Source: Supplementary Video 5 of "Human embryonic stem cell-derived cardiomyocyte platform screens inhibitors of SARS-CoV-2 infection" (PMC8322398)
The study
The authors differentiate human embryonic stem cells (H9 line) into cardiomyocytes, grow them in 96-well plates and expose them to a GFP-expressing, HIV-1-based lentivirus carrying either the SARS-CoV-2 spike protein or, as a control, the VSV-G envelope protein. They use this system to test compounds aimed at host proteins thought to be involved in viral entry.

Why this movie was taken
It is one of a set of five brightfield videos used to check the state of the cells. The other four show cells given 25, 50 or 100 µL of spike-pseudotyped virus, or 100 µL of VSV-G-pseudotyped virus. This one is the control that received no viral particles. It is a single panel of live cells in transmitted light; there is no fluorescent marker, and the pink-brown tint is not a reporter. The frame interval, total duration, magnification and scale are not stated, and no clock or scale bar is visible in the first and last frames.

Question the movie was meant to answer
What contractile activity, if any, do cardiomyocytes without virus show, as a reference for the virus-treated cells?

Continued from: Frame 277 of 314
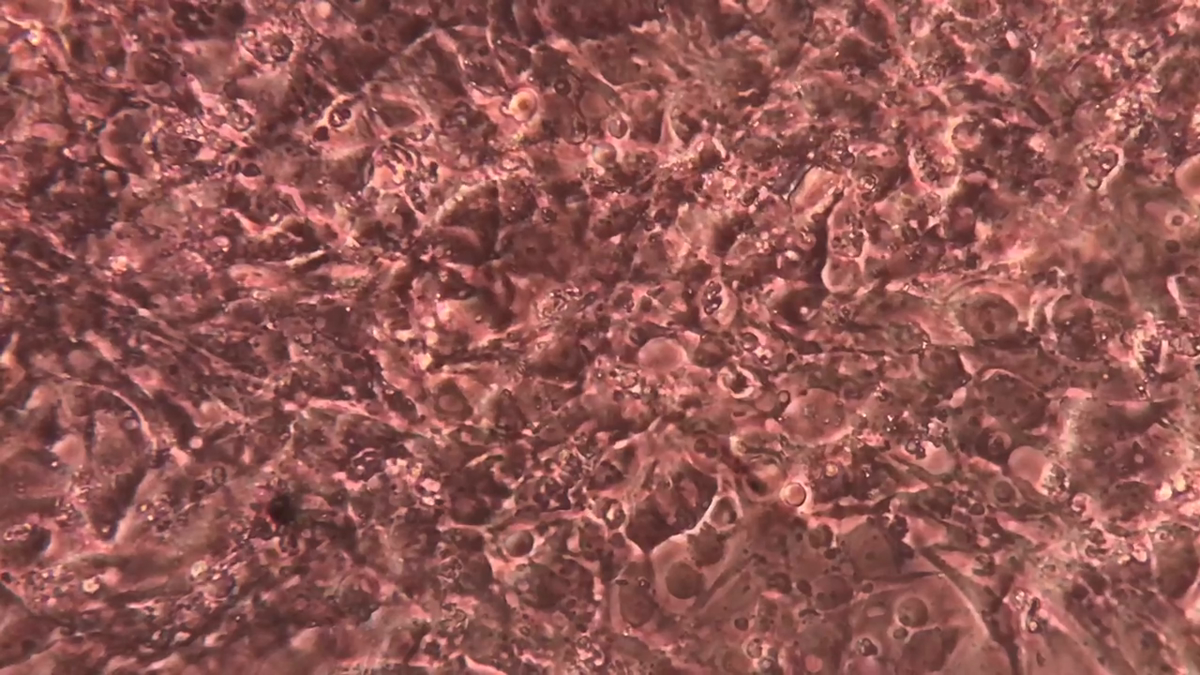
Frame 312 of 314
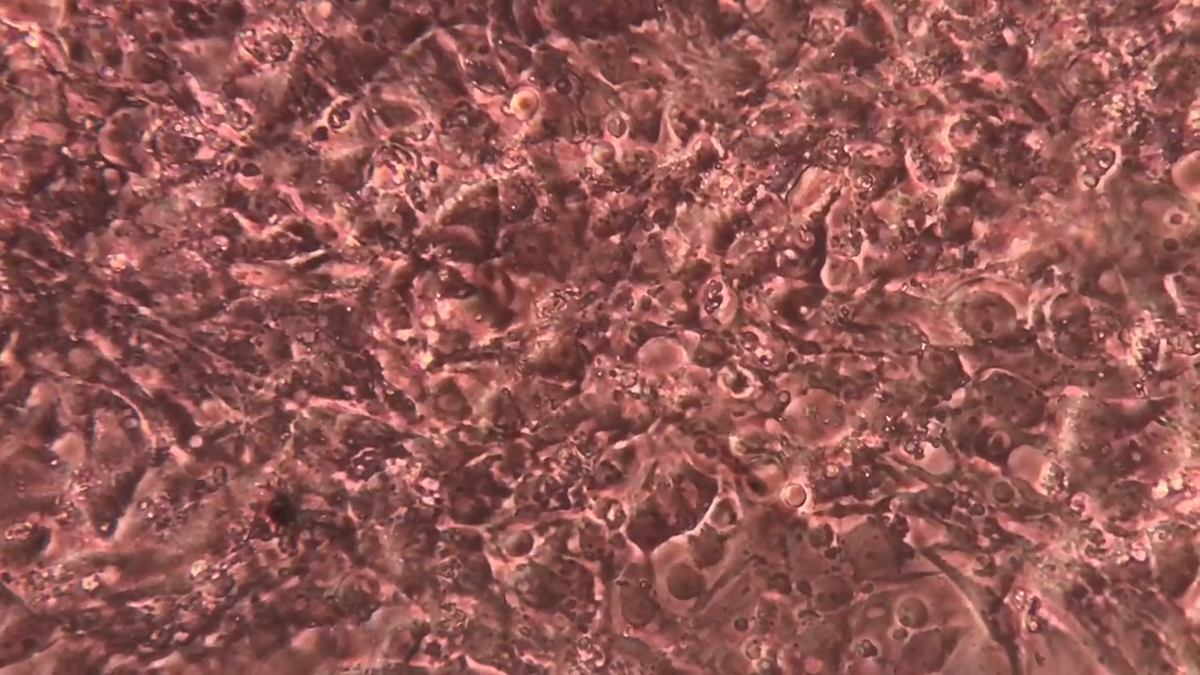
The layer beats three more times, near frames 288, 298 and 309, and is relaxing at frame 312. The contraction interval and size remain as they were at the start of the movie, giving this virus-free field a steady, field-wide rhythm as its reference. Resting positions have crept by only about 0.1% of the field width, which could be slight stage drift or slow tissue movement.

The folded cell, the vacuolated cells and the cells near the patch are pulled and released each time, while adhesions keep the layer in place. Vacuoles and refractile bodies are therefore compatible with regular beating, and similar features in treated wells would not alone indicate viral injury.

Over the patch, pale material continues its one-way slide at about the earlier pace. Its slowness and lack of return separate it from the contraction cycle. No cells visibly round up or detach.

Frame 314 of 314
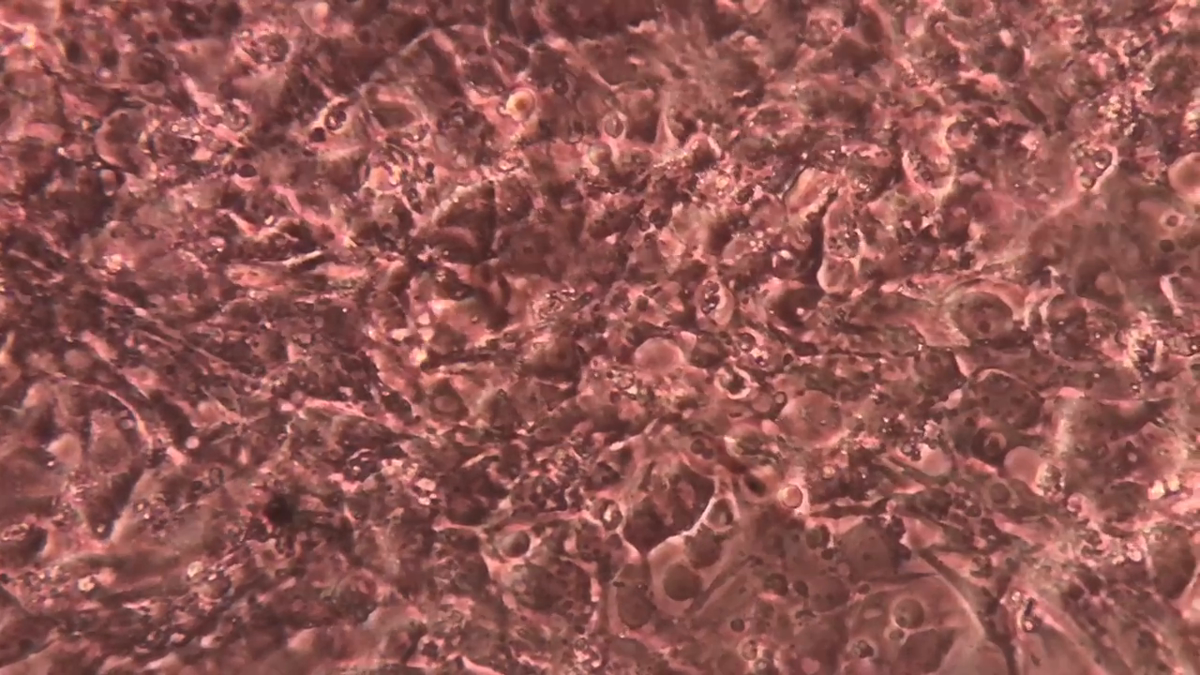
The last two frames do not show another beat. The layer contracted at about frame 309 and was relaxing at 312, so on its own rhythm the next pull would be due near frame 319 or 320. Instead, cells everywhere jump in nearly the same direction, backward relative to the contraction pull, and settle beyond their usual resting place. Detail is lost in frame 313 and partly regained in 314.

The smooth patch changes abruptly as well: the pale material that had slid slowly for more than a hundred frames is replaced by a larger dark area with a new border. A break in the recording, with later material joined on, or a bump to the dish would fit these changes better than muscle shortening. They should be left out of any measure of contractility.

Cell contacts and vacuoles persist through the jump without visible detachment.

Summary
In stem-cell-derived cardiomyocytes generally, spontaneous action potentials admit calcium, stores release more, and myosin shortens the cell; reuptake and elastic adhesions reset it. Gap junctions can spread the impulse through a sheet. Here the virus-free layer beats throughout. About 30 contractions occur, from frame 2 to frame 309, one every 10.6 frames, with beat-to-beat deviations no larger than the frame spacing can resolve. A typical cell travels only about 0.2% of the field width, and cells near the patch side up to about 0.4%, so the beat is nearly invisible in stills. Each cycle has a fast pull of one or two frames, a return over about five, and slow repositioning. Amplitude is steady and no beat is missed.

A separate, slower process affects the smooth patch. From roughly frame 150 pale, blurred material slides one way over the beating cells and a darker zone opens behind it. Vacuoles and refractile bodies are present from the start, with no visible new rounding or detachment. Frames 313–314 are a jump in the recording or a bump, not a beat.

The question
The movie answers it: without virus, these cells contract spontaneously, regularly and across almost the whole field. Fine, regular ripples on fixed structures in the kymograph are the beats. Compression does not explain them, because their spacing is not a whole number of frames and neighbouring regions move by different amounts and in different directions; a rigid sway would move all regions alike. The reference is a rhythm of 10.6 frames per beat with constant small excursions. It cannot be turned into beats per minute, because the frame interval is not stated, and movement alone gives neither force nor voltage. One field cannot describe every virus-free well.

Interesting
First, the patch side starts its fast pull up to about a frame before the opposite side, and its cells travel farthest. A wave of excitation entering from there is possible, but so is mechanical tugging; in other cardiomyocyte sheets contraction order does not always follow electrical order (PMC7511828). Confidence is high in the shared beat, moderate in the delay and low in its cause. Faster imaging with a voltage or calcium dye, with and without a myosin inhibitor such as blebbistatin, would separate them. Recording above 70 frames per second is recommended for resolving the upstroke (PMC5805275).

Second, all four companion fields, three given spike-pseudotyped virus and one VSV-G-pseudotyped virus, also beat rhythmically, at about 9.3–9.9 frames per beat and with larger typical excursions than this control. Virus therefore did not abolish beating in those fields. The differences could come from culture density, location or frame rate, so a treatment effect cannot be claimed from one field each. Matched frame intervals and replicate wells would test it.

Third, the pale material's one-way slide over cells that beat in place is clear, its identity uncertain. Loose debris or a detached sheet above the layer is my leading guess; a slowly retracting cell process is possible. A focal series and a membrane dye would tell.

Fourth, broad, spread cells with large round bodies lie among crowded, granular cells and move with the beat. They may be myocytes or passive cells towed by neighbours. Troponin T, vimentin and connexin-43 staining could test this.

